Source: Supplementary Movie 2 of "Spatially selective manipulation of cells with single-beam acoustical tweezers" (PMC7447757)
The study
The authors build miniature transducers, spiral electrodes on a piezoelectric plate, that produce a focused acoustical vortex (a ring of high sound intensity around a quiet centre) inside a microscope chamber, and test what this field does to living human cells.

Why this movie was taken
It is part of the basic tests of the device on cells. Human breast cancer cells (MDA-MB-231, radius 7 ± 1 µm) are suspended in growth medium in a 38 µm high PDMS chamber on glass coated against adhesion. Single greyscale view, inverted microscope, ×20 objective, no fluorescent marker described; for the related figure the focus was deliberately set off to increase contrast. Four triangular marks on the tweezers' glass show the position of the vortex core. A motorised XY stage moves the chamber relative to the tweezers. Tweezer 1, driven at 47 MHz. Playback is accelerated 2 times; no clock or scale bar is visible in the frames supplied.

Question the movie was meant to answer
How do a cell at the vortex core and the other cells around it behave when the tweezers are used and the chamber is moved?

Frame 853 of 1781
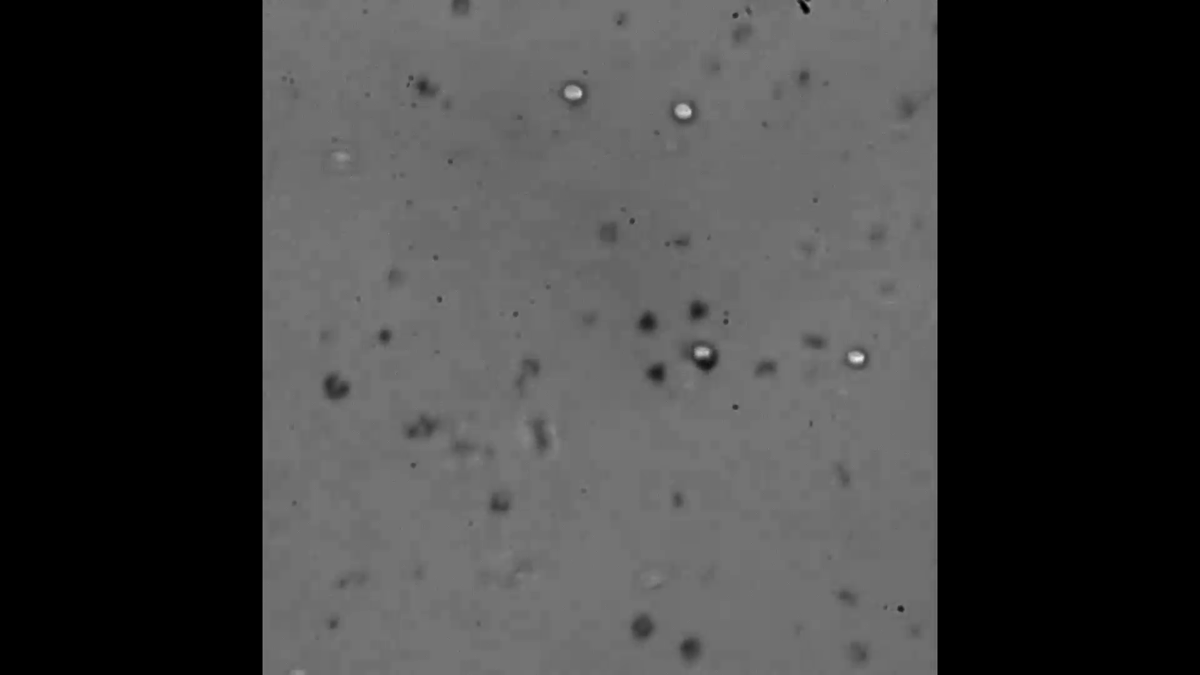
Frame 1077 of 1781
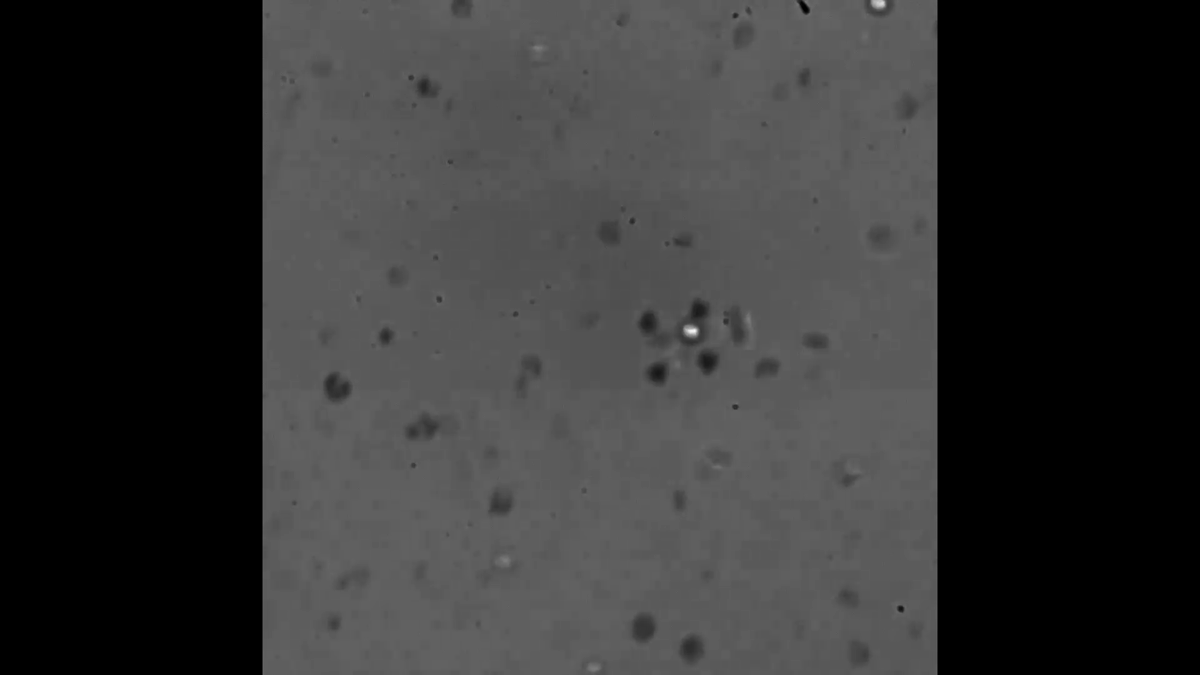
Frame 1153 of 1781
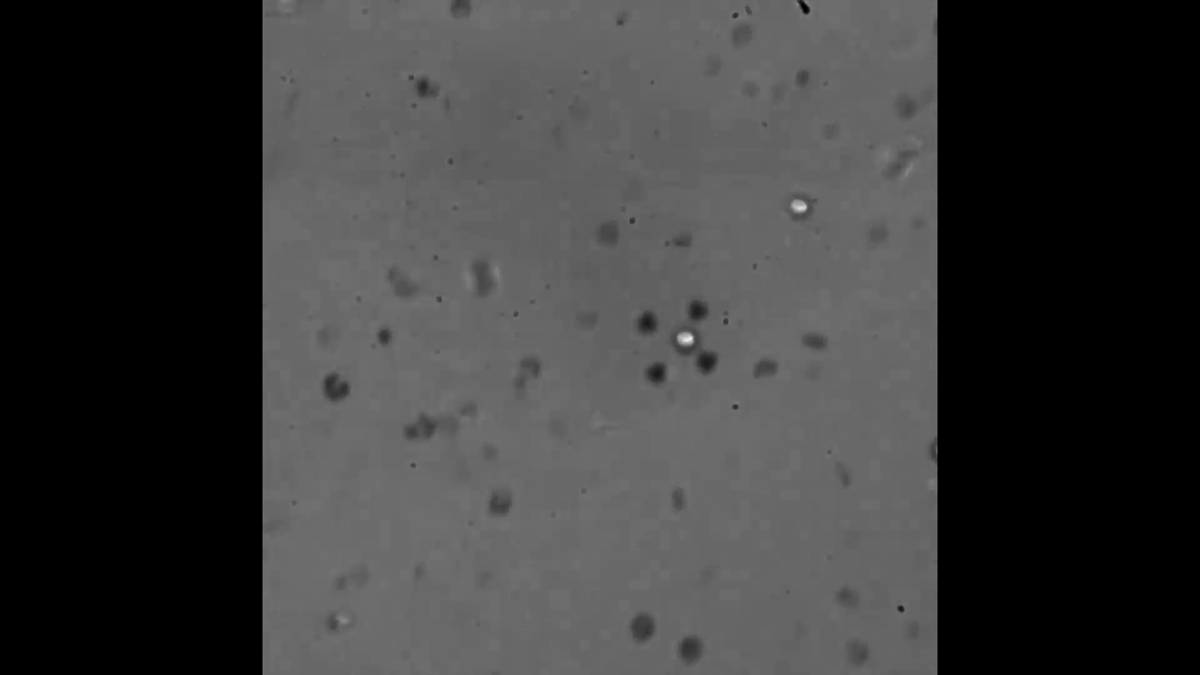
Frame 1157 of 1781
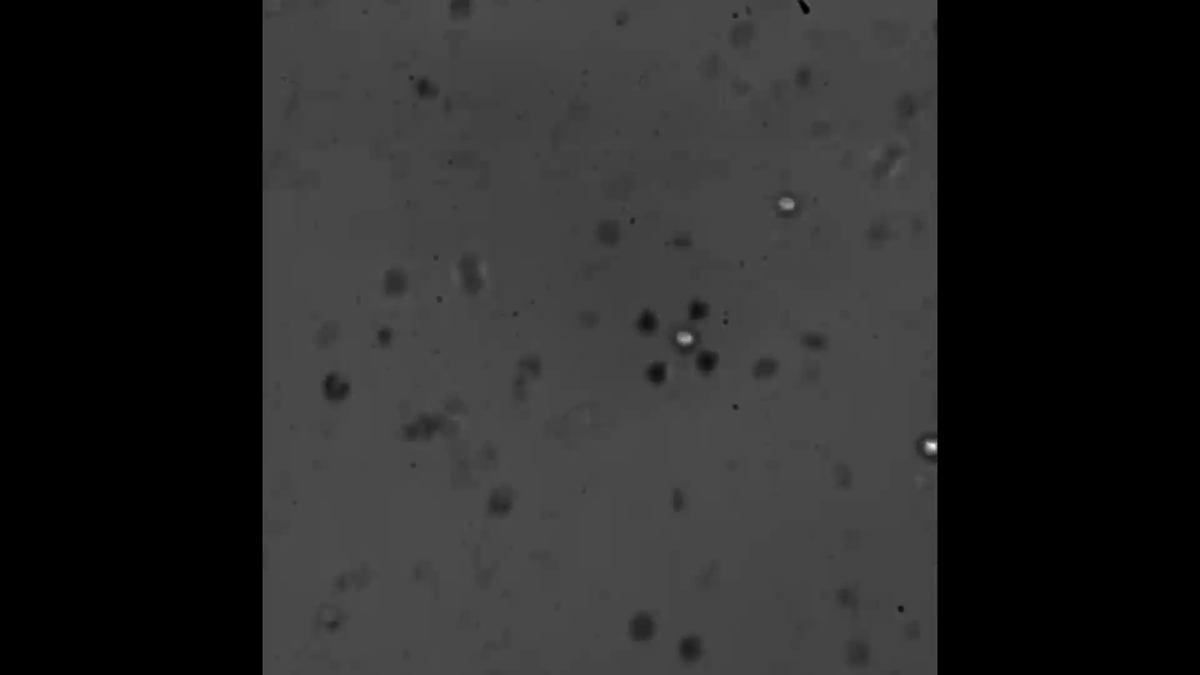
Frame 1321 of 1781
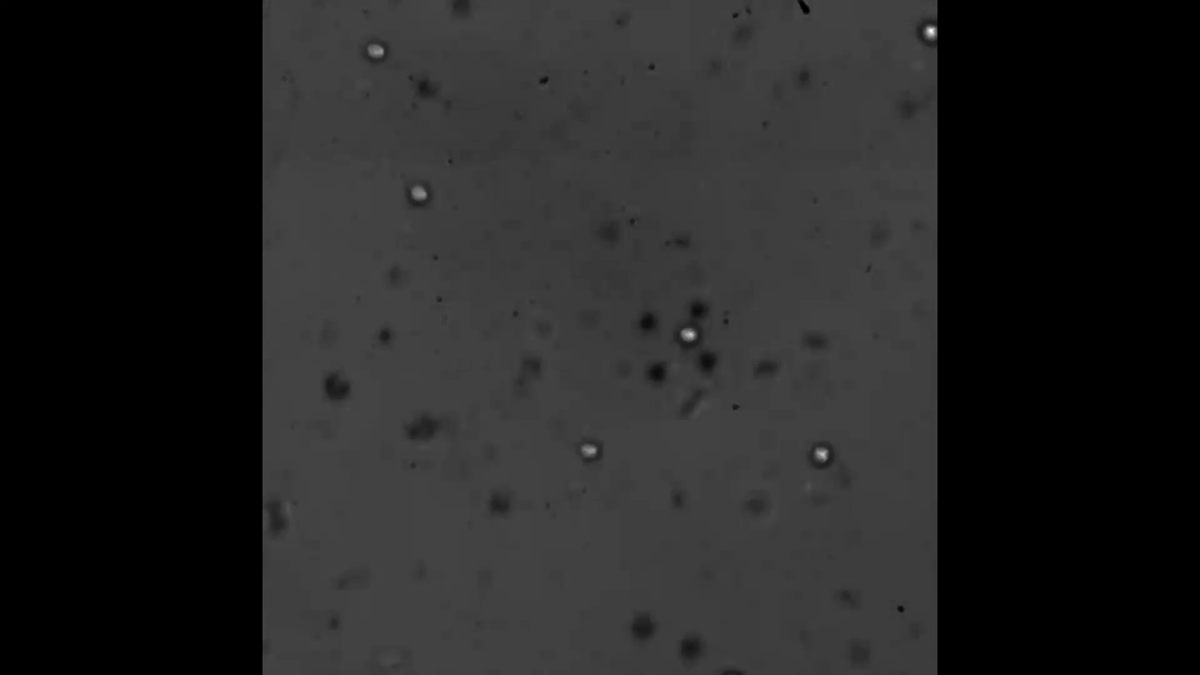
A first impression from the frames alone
The released first cell does not stay where it was dropped, while never-trapped cells keep their places. Seen: at 816-867 the released cell lies about five diameters beside the nearest original neighbour. At 1321-1324 and 1365-1375 that release site is in view and empty. A round cell now lies about six to seven diameters from the same neighbour in a clearly different direction. That place was in view and empty at 664, 715, 766 and 816, so a resident cell was not simply overlooked. By 1605-1609 this cell has left that place too, and at 1628 a bright body at the field edge lies about nine diameters from the neighbour, along the same path. Read as one cell, the released cell drifts about six diameters by 1321 and roughly two more by 1628. The never-trapped neighbours shift by less than about a diameter and return. The notes recorded only a slide of about one diameter. Inference: trapping may turn a lightly attached or settled cell into a freely drifting one, by breaking weak contacts or lifting it off the glass. The cell's identity across the gap in view is inferred. This matters because release at a chosen place is only useful if the cell stays there.

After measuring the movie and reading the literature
One released cell wanders off; neighbours stay
In the one release this movie shows, the cell let go by the acoustic tweezers drifted away, by 1.4 cell diameters while followed directly and probably about 13 by its last sighting, while five of five never-trapped cells re-sighted over long spans stayed within about one diameter of where they began.

The test that would matter most cannot be run: the movie contains one release, almost no view of that cell before trapping, no height measurement and no display of when the sound is on. What follows describes one cell.

That cell (1 of 1 released) really does leave the place where it was dropped. I rebuilt the chamber's coordinates from its fixed marks with the cells masked, and mosaics from three epochs coincide. The cell comes free at about frame 781 and is followed without interruption to frame 934, by which time it has moved about 1.4 cell diameters. It then leaves the field.

When the region returns at frame 1264, the release site is empty. By 1294 a cell lies in a place that had earlier been in view and empty, moving the same way. If it is the same cell, which I rate at nearly nine in ten, the total is about 9 diameters by frame 1321 and 13 by frame 1666. The first reader underestimated this.

Five of five never-trapped cells re-sighted over more than 1,200 frames ended within about 6.5 pixels of where they began and never strayed beyond 13; a cell is about 16 pixels wide. The contrast is clear, but with one drifter among six cells, chance alone would pick the released one 1 time in 6.

The cause is untested. Motion begins before the second cell is captured, apparently with the trap off, and its direction stays similar while the tweezers sit at different bearings. This favours slow liquid motion acting on a cell not held by the floor. Against a steady flow, the cell stalls or slightly reverses just after the second capture and then moves three to five times faster, and a neighbour 110 pixels away does not move. A far-reaching acoustic effect may contribute: another free cell steps outward by 4 pixels at that capture, although two others step by only about 1. The paper says the second ring can slightly affect free cells at large power.

That trapping loosened or lifted the cell is possible but not shown. The ring profile gives no lasting sign of height, and the cell may have been loose from the start. None of the four other movies inspected shows a release that can be followed.

The passages of the paper and supplements that I read do not report the drift, and Fig. 3a stops at delivery. Fig. 3c shows placed cells in intended letters, so drift is not the rule. A loose cell drifting in a low-adhesion chamber is ordinary. The practical point is small: in this case, release did not guarantee placement.

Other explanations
1. A different cell arrives at (250,-27): about 0.12. Against: empty release site, place empty before, bridging speed (about 33 px/100 frames) within the measured 16-60. Shape agrees (released elongation 1.4 at 9.8 and 8.7 deg; later cell 1.4 at 9.6 deg; C0 23-24 deg) but weakly, since C3 and others also lie at 7.5-12 deg. For: out of sight through two gaps, and centre brightness changes from 23-25 to 35, equal to C0. If true, only the 1.4-diameter drift remains, and a never-trapped cell would then be drifting, against the contrast claimed.

2. Long-range acoustic push or streaming from the active tweezers: about 0.3, can combine with flow. For: acceleration after the second capture; outward component in seven of eight windows; C13 steps 4.2 +/- 0.4 px outward at about 165 px at capture. Against: drift before capture; f863-895, just after capture, is inward (cosine -0.64); C0 and the released cell step only about 1 px; range 290-415 px.

3. Always a looser cell, the others slightly stuck: about 0.5, not separable from loosening by trapping. Against general sticking: neighbour cell 1 stayed near its place for about 650 frames (up to about 10 px as the trap passed) and was then trapped.

4. Registration or stage artefact: below 0.02; other cells in the same frames stay put, residual SD mostly about 1 px.

5. Active migration: about 0.01, from speed and round suspended form; frame rate not verified.

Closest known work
PMC7447757 (source, opened), nearest: its introduction says that in earlier standing-wave work by Guo et al. each placed cell was left to adhere before the next was moved, since free cells would otherwise move together. Same: unattached cells do not hold their place. Different: there the unselective field moves them. Left as new: one tracked example of a cell wandering after release from a selective vortex trap.

PMC6461452 (same group, opened by keyword): only the trapped particle moves while others stay beyond the first ring; secondary rings decay as 1/r^2. Same: selectivity. Different: no tracking after release in the passages read.

PMC7354944 (not opened, abstract opening only): microbubble trapping and payload release; different subject.

That unattached suspended cells drift with slight flow is established general knowledge. Four searches gave no paper measuring it after release from vortex tweezers; the search covers titles and abstracts only.

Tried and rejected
- First mosaic registration returned no output; rerun with binned images.
- Moving-debris tracer search: only stationary structures, low power, not evidence of no flow.
- Height signature: released centre brightness 23-25, trapped 36, later 35, C0 35; no lasting difference, so lifting is not supported.
- Purely radial repulsion: cosine ranges from -0.64 to 0.99; not consistent.
- Steady flow alone: the stall at f863-895 and later acceleration do not fit.
- Stage motion as sole driver: drift continues with the core stationary in the chamber at f898-910.
- Further releases in Movies 3-6: none found that could be followed.

